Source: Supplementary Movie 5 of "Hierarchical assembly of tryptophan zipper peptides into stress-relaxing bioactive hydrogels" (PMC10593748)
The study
The authors design a short self-assembling peptide that forms a hydrogel, characterise its structure and mechanics, and test it as a matrix for cells and human intestinal organoids, alone or blended with the matrix protein laminin, in comparison with Matrigel.

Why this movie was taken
It is one of four matching movies (Matrigel, pure Trpzip, Trpzip with low laminin, Trpzip with high laminin); this is the high-laminin condition (3 mg/mL). The organoids come from rectal biopsy stem cells of people with cystic fibrosis, homozygous for DF508-CFTR. After 6-7 days of culture they received forskolin together with the CFTR modulator Trikafta (VX-770 + VX-661 + VX-445). The methods say organoids were moved to small Matrigel droplets for this assay, so the gel around them during filming is uncertain. Single-panel greyscale brightfield, no fluorescence shown; one frame every 10 min for 90 min (clock in h:min). Scale bar 200 µm.

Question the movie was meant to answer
Do organoids grown with high laminin change in size after CFTR correction and activation, and what does that indicate about their epithelial polarity?

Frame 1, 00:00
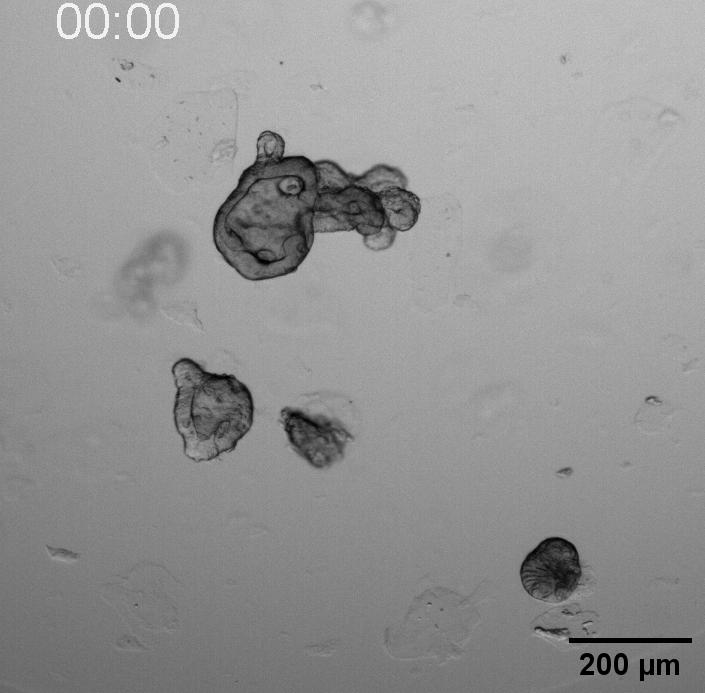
These organoids are closed sheets of rectal epithelium grown from patient stem cells. In the apical-in arrangement, each cell's base faces the gel, where laminin can engage integrins and help set polarity (in enteroids, blocking β1-integrin turns the apical side outward; PMC6391775), and its apical membrane faces a sealed lumen. Forskolin raises cAMP, so protein kinase A activates apical CFTR; chloride and bicarbonate enter the lumen, water follows, and the organoid swells. DF508-CFTR misfolds and mostly fails to reach the surface. From other work, VX-661 and VX-445 help it fold and traffic, while VX-770 holds the channel open. Swelling therefore needs rescued CFTR, a tight epithelium and inward-directed secretion; apical-out organoids would not be expected to inflate.

At the start, the largest organoid already has a lumen filling roughly half of its main body, enclosed by a wall about 20-28 µm deep, which suggests tall columnar cells under little stretch. Its inner surface is folded, and several rounded buds, probably crypt-like, project from the body. A smaller neighbour also has a thick wall, about 26 µm on one flank, around a paler interior. A compact organoid has no clear lumen, a dense core and radial striations that are probably columnar cell edges, a look reported for apical-out enteroids (PMC6391775). A ragged dark cluster may be damaged. The existing lumens fit apical-in polarity, but brightfield alone cannot prove it. Untreated CF rectal organoids usually have small lumens and fill partly when correctors are given overnight (PMC10572896), so a lumen this large may mean some CFTR function before filming.

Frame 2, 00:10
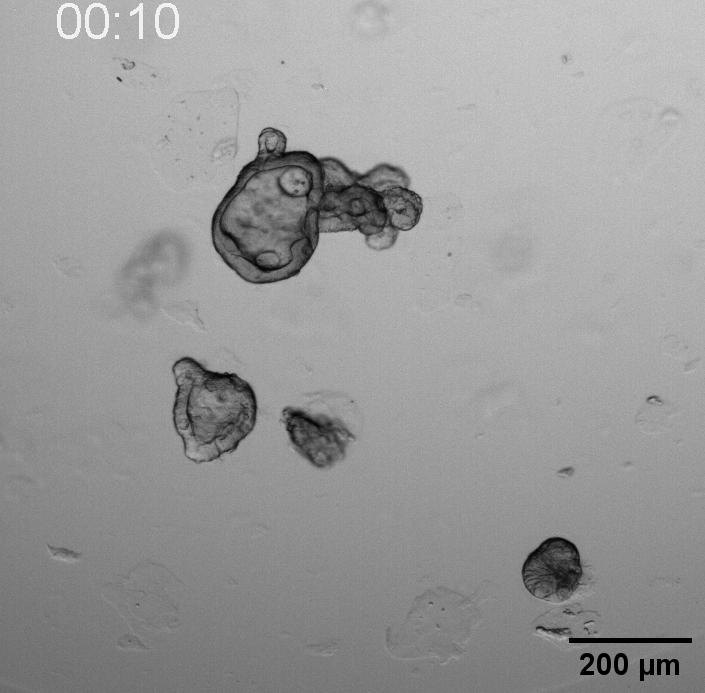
The largest organoid has begun to inflate, as expected if its epithelium is pumping ions, with water following, into a sealed lumen. Its main body is about 6-7% wider and longer, and the lumen has grown more than the outline. The wall has thinned, on one flank from about 19 to 14 µm, so the columnar cells are probably being stretched shorter and broader. The inner folds are smoothing, and a rounded compartment, perhaps a crypt mouth seen end-on, has widened by roughly a third. In the side bud next to the body, a small ringed cavity widens from about 16 to 21 µm, so that bud's lumen probably starts filling too. Ten minutes is too short for growth by division.

The smaller neighbour widens by 3-4% around a clearer lumen, and its flank wall thins from about 26 to 20 µm. This supports apical-in secretion in both. The compact organoid does the opposite: its outline contracts slightly, by 2-3% in area, and its dense core becomes more transparent, so it is changing without filling. The ragged cluster keeps both its size and its opacity, arguing against a uniform osmotic, focus or illumination effect. Such a fast start suggests some functional CFTR was already at the surface, since rectal organoid assays usually give correctors about 24 hours beforehand (PMC10572896); whether they were given beforehand here is unclear.

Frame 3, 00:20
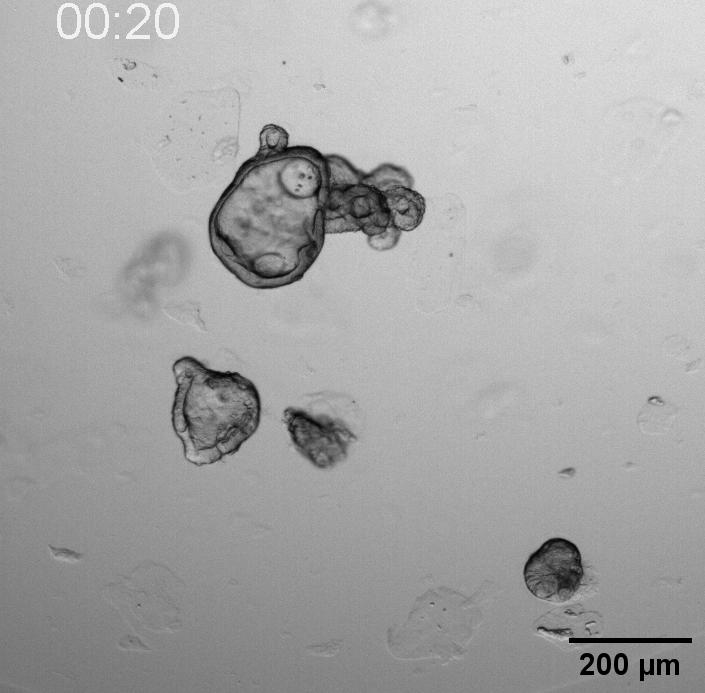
The largest organoid keeps filling, and in volume it is filling faster: if it is as deep as wide, it gains about 0.9 nL against 0.6 nL in the first ten minutes. That would fit secretion still building up as cAMP rises, while its tight junctions hold the fluid in. Its main body gains another 7% or so in width and 8% in length, from roughly 178 × 214 to 191 × 232 µm. The wall thins again, at the base from about 22 to 19 µm, while the inner folds flatten over the upper flanks but persist near the base. The epithelium is therefore probably accommodating fluid by both unfolding and stretching its cells.

Two rounded compartments inside its outline widen by about a quarter. Specks in the upper one, perhaps shed cells or mucus, fit a fluid-filled space such as a dilating crypt. The side bud next to the body opens further, its ringed cavity widening from about 21 to 29 µm, and the outermost bud shows a small pale centre, so these buds probably also secrete inward.

The smaller neighbour widens by 5-6%, on both flanks equally, and lengthens by about 3%, consistent with weaker inward secretion. The compact organoid contracts by a further 2% or so in area, and its dense core clears markedly as central striations fade, so its cells are changing shape or position without net filling. The ragged cluster does not change, so the response remains uneven.

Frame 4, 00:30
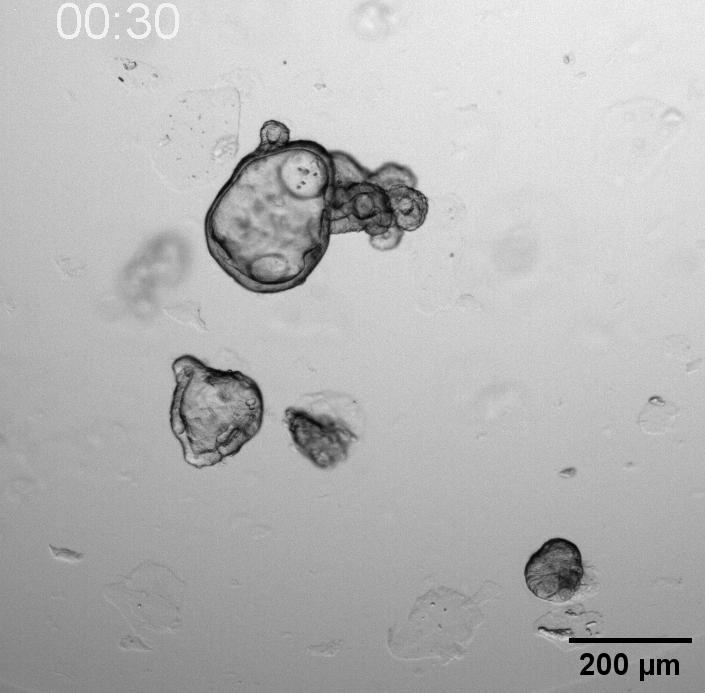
The largest organoid goes on filling without slowing, so its epithelium is still secreting inward and shows no visible leak or mechanical limit. Its main body grows another 7% or so, from about 191 × 232 to 204 × 248 µm. If it is equally deep as wide, that adds roughly 1 nL in ten minutes, similar to or slightly more than the previous interval.

The wall thins a little further, at the base from about 19 to 16 µm. The lower folds shrink but remain, leaving some slack still to unfold before cell stretching must do all the work. Both rounded compartments widen by nearly a fifth, and the specks in the upper one spread apart, supporting fluid-filled spaces rather than solid cell masses. The bud next to the body widens its cavity from about 29 to 33 µm, and the outermost bud's pale centre has rounded up to about 20 µm, so filling reaches into at least these two buds.

The smaller neighbour widens by about 5% again and its flank wall thins to about 13 µm, half its starting depth, making inward secretion more convincing. The compact organoid's core clears only a little more and its outline holds at roughly 5% below its starting area, close to the limit of measurement; it may be apical-out, lack an open lumen or have little active CFTR, so its polarity stays unresolved. The ragged cluster remains unchanged.

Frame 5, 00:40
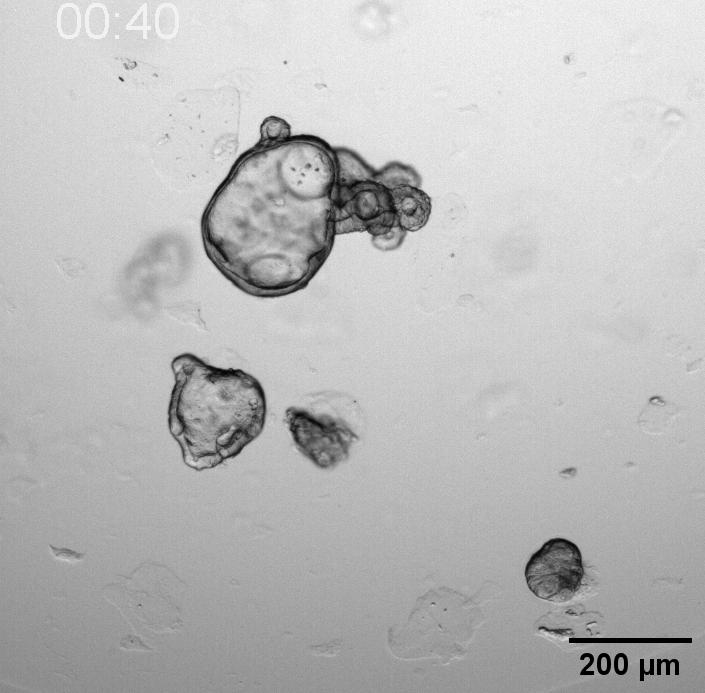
The largest organoid keeps secreting into its lumen with no sign of a plateau 40 minutes in. Its main body grows by roughly 6-7%, from about 204 × 248 to 219 × 263 µm. Under the same depth assumption that is a little over 1 nL, so fluid entry is about as fast as before and the junctions still hold.

The outline's area rises by about an eighth, and the basal wall thins by a similar fraction, to around 14 µm. That fits a fixed amount of epithelium being spread flatter, with little new tissue needed. Short folds still project at the lower flanks, so some slack remains. The upper compartment widens by about a tenth, more slowly than before, and its specks drift further apart. The cavity in the bud next to the body widens to about 36 µm behind a thinning rim, so this bud is dilating as well as being carried outward.

The smaller neighbour widens another 3% and lengthens by about as much, with both flanks moving outward alike, as expected of pressure in one lumen. A crease in its wall is opening into a pale pocket, perhaps a crypt mouth or fold being filled from the lumen. The compact organoid and ragged cluster keep their outlines, and the compact organoid's core has nearly stopped clearing.

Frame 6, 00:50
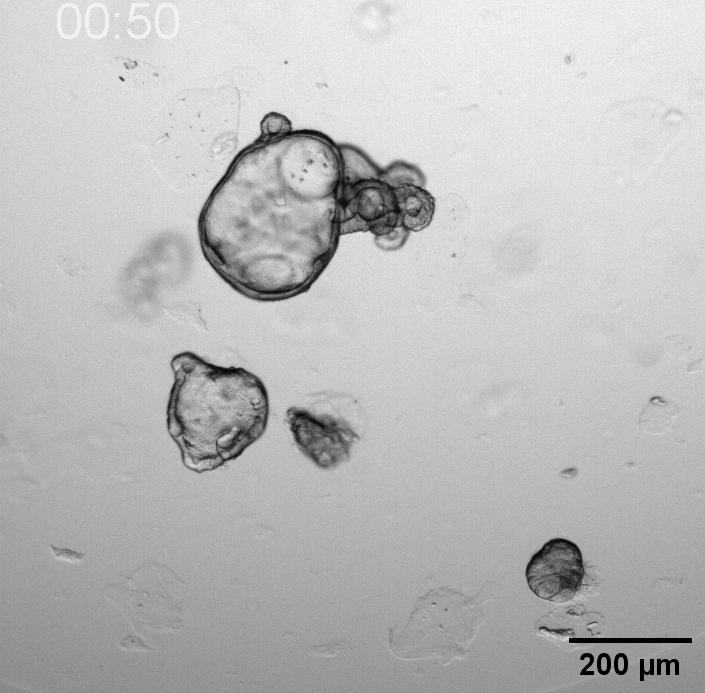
The largest organoid is still pumping fluid into its lumen at an undiminished rate 50 minutes in. Its main body grows by about 5-6%, from roughly 219 × 263 to 233 × 277 µm. Under the same depth assumption, that is again a little over 1 nL. The percentage gain is slipping only because the organoid is larger, so neither CFTR activity nor wall tension yet appears to limit filling.

The basal wall thins only slightly, to about 11-13 µm, close to what I can measure. Short folds remain at the lower flanks, so the epithelium has not used all its slack. The upper compartment widens by about a tenth, keeping pace with a slowly stretching pouch. The side buds shift outward less than the wall beside them, and the one next to the body dilates further, its cavity widening from about 36 to 40 µm.

The smaller neighbour widens another 4-5% and lengthens by 3-4%, which fits pressure acting throughout one lumen. Its flank wall is down to about 10 µm and the pale pocket in its wall enlarges. The compact organoid and ragged cluster hold their size, so the compact organoid is still not filling.

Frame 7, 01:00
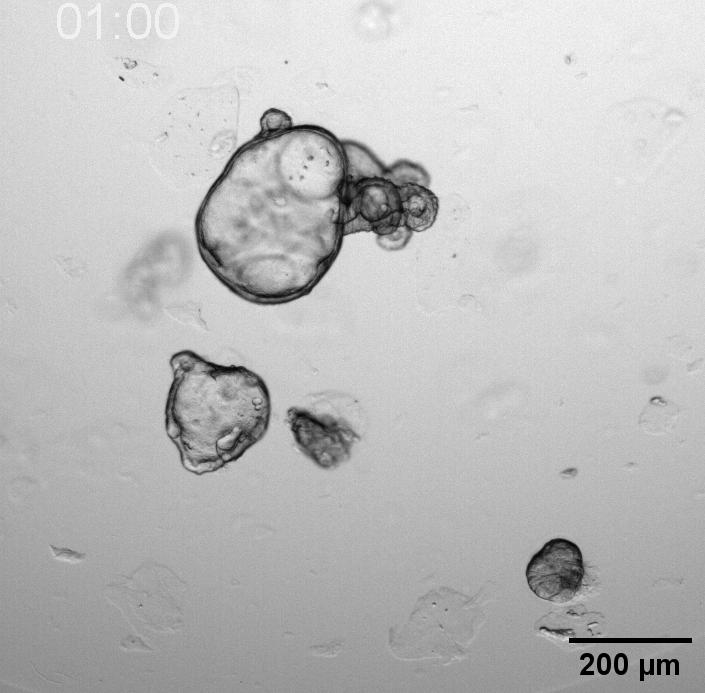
The largest organoid is still secreting into its lumen an hour in. Its main body gains about 4-5%, from roughly 233 × 277 to 243 × 290 µm, again about 1 nL if it is as deep as wide. Cell number can hardly have changed, so output per cell is roughly steady, with any slowing too small to separate from measurement error.

Since the start, the main body's outline area has about doubled and its volume roughly tripled; counting the buds, the whole organoid covers about 1.6 times its starting area. In other work, total area gain over 60 minutes is a standard readout of CFTR function, and DF508-homozygous rectal organoids swell far more with this triple combination than with vehicle (PMC10572896). The size of this response fits rescued DF508-CFTR, but it comes from single organoids without an untreated control here.

The basal wall shows no clear further thinning, and short lower-flank folds persist. The upper compartment widens by nearly a tenth. The bud next to the body now holds a clearly pale cavity, about 42 µm across, so part of the bud cluster is filling too.

The smaller neighbour gains 2-3% in width and length, fitting one pressurised lumen. The compact organoid and ragged cluster keep their size.

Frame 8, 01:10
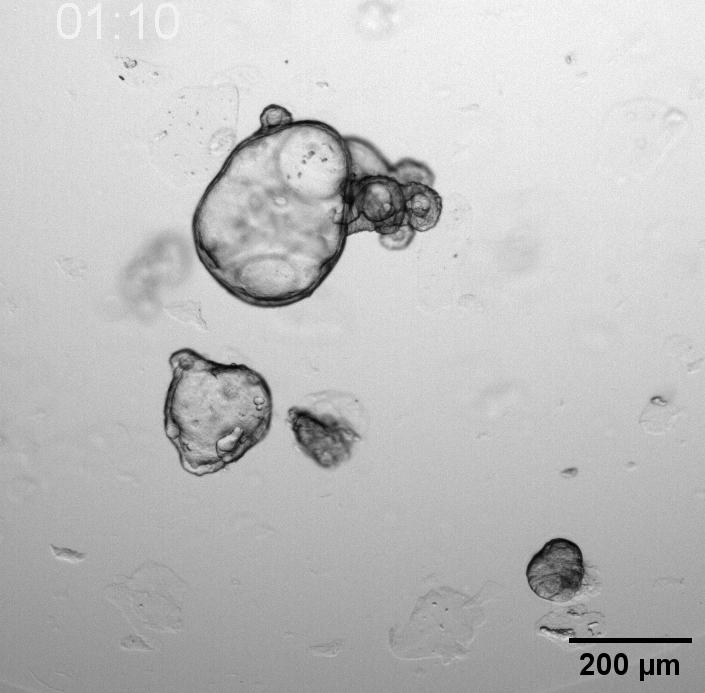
The largest organoid's epithelium is still driving fluid inward beyond the hour, so CFTR activity and the junctional seal show no sign of failing. Its main body gains roughly 4% in each direction, from about 243 × 290 to 252 × 301 µm, again about 1 nL under the same depth assumption. Near-constant filling over so many intervals suggests that ion secretion, rather than wall stiffness, sets the pace, and the short folds at the lower flanks still provide some slack.

The upper compartment widens by only about 5%. Its specks now rearrange, some drawing closer together, so they are probably loose in fluid rather than spread by a stretching wall. The bud next to the body widens its cavity from about 42 to 46 µm. The outermost bud's round pale centre also enlarges inside a dark rim, which makes a small filling lumen likelier than a focus change.

The smaller neighbour gains 2-4% in width and length and its pale wall pocket grows, so its weaker secretion also persists. The compact organoid and ragged cluster keep their size, keeping the evidence for inward-directed secretion limited to two organoids.

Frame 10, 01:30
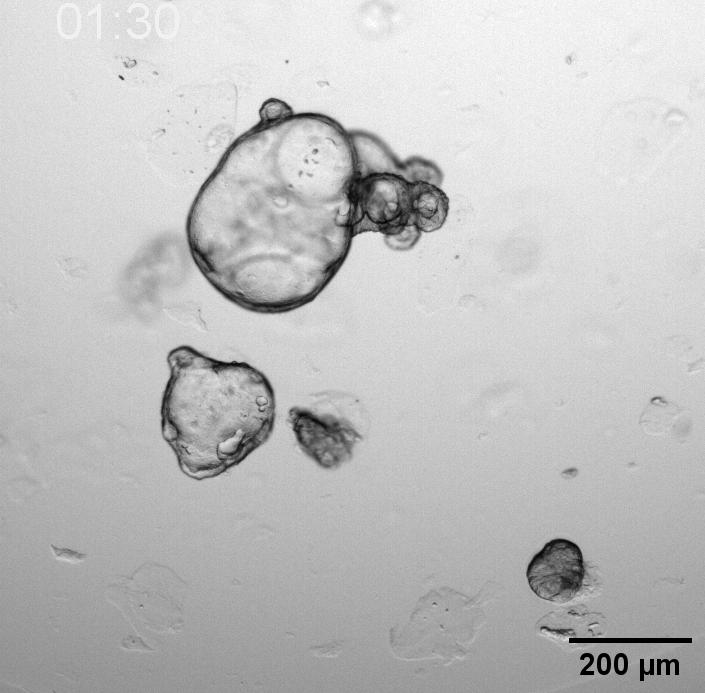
The largest organoid's epithelium is still secreting inward at 90 minutes without a plateau. Over these 20 minutes its main body grows about 7-8%, from roughly 252 × 301 to 272 × 323 µm. Under the same depth assumption that is still a little over 1 nL per ten minutes. Since the start, its outline area has increased about 2.6-fold and its volume roughly fourfold.

Short lower-flank folds persist, so the epithelium has not stretched fully smooth. The upper compartment widens by about a tenth, and its specks regroup again, supporting loose material in fluid. The bud next to the body widens its pale cavity from about 46 to 57 µm, some 3.5 times its starting width, and the outermost bud's lumen is larger too, so these buds are filling with the body even though overlapping tissue hides how they connect.

The smaller neighbour gains about 5% each way, and its flank wall is now only about 7-8 µm deep against 26 µm at the start. The compact organoid ends slightly smaller than it began, with a clearer core, while the ragged cluster shows no response. Two organoids therefore behave as sealed, apical-in epithelia with functional CFTR; the compact one does not, and could be apical-out. This movie alone cannot credit that polarity to laminin.

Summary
Rectal organoids swell when forskolin raises cAMP and activates CFTR. Chloride and bicarbonate move into a sealed apical lumen and water follows. DF508-CFTR needs modulators to reach the membrane and open; the folding and trafficking steps come from other work, not this movie.

The largest organoid began filling by 00:10 and never reached a plateau. Its body grew from about 168 × 202 µm at 00:00 to 219 × 263 at 00:40, 243 × 290 at 01:00 and 272 × 323 at 01:30. The body's outline area rose about 2.6-fold and its estimated volume roughly fourfold; with the buds, the whole organoid about doubled in area. The thick wall thinned mainly before 00:50 and most inner folds flattened, so existing epithelium probably unfolded and stretched; division is too slow to explain this. The side bud next to the body dilated throughout, its cavity widening from about 16 to 57 µm, and the outermost bud opened a smaller lumen.

The smaller neighbour filled more modestly, about 1.4-fold wider and 1.3-fold longer by 01:30, while its flank wall thinned from about 26 to 7-8 µm. The compact organoid contracted by about 5% in area within 30 minutes and its dense core cleared. The ragged, possibly damaged cluster did not change.

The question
Partly. Two organoids clearly swelled (compare 00:00, 00:40, 01:00 and 01:30), by roughly 2.6-fold (body) and 1.8-fold in outline area. Lumen expansion with wall thinning indicates inward secretion across a tight epithelium, which fits apical-in polarity and functional CFTR in those two. Unchanged neighbouring material argues against a general osmotic or focus effect.

The companion movies point the same way: most Matrigel organoids swell, some about twofold by 01:00, with a few shrinking back by 01:30, whereas the organoids in pure Trpzip and low laminin, two large ones in each, shrink by about 9-25%. High laminin therefore goes with Matrigel-like swelling, though with only a few organoids per movie and a possible transfer to Matrigel before filming.

Polarity is inferred, not seen. The compact organoid remains unresolved: its striated, lumenless look and slight shrinkage resemble the companion organoids that shrink and apical-out enteroids in other work (PMC6391775), but it could also be lumenless or low in active CFTR. Without untreated or CFTR-inhibited organoids, the movie cannot separate forskolin from Trikafta effects.

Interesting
1. The largest organoid's estimated volume rose by about 0.6 nL in the first ten minutes and then almost linearly, about 0.9-1.3 nL per 10 min. Transport capacity, rather than wall tension, may set the pace. Moderate confidence, since depth is assumed. Test with 3D imaging, graded CFTR inhibition and lumen pressure measurements.

2. Its regions yielded unequally: the speckled compartment and the cavity of the nearest bud each widened three- to fourfold against 1.6-fold for the body, while the top bud became shorter and broader. Small cavities may simply have more room to open, or crypt-like regions may be softer or secrete more. The difference is fairly clear; the cause is a guess. Test with dye injected into the lumen, actomyosin imaging and myosin inhibition.

3. The compact organoid's core became much more transparent between 00:00 and 00:30, then steadied; central striations faded but those along one flank persisted, and its outline shrank slightly. The ragged cluster kept its opacity, so illumination does not explain this. Outward secretion with loss of internal fluid would fit an apical-out organoid, but cell rearrangement or rotation could also do it. Low confidence in the cause. Test with 3D membrane imaging, then ZO-1, ezrin and β4-integrin staining, plus a cAMP reporter.

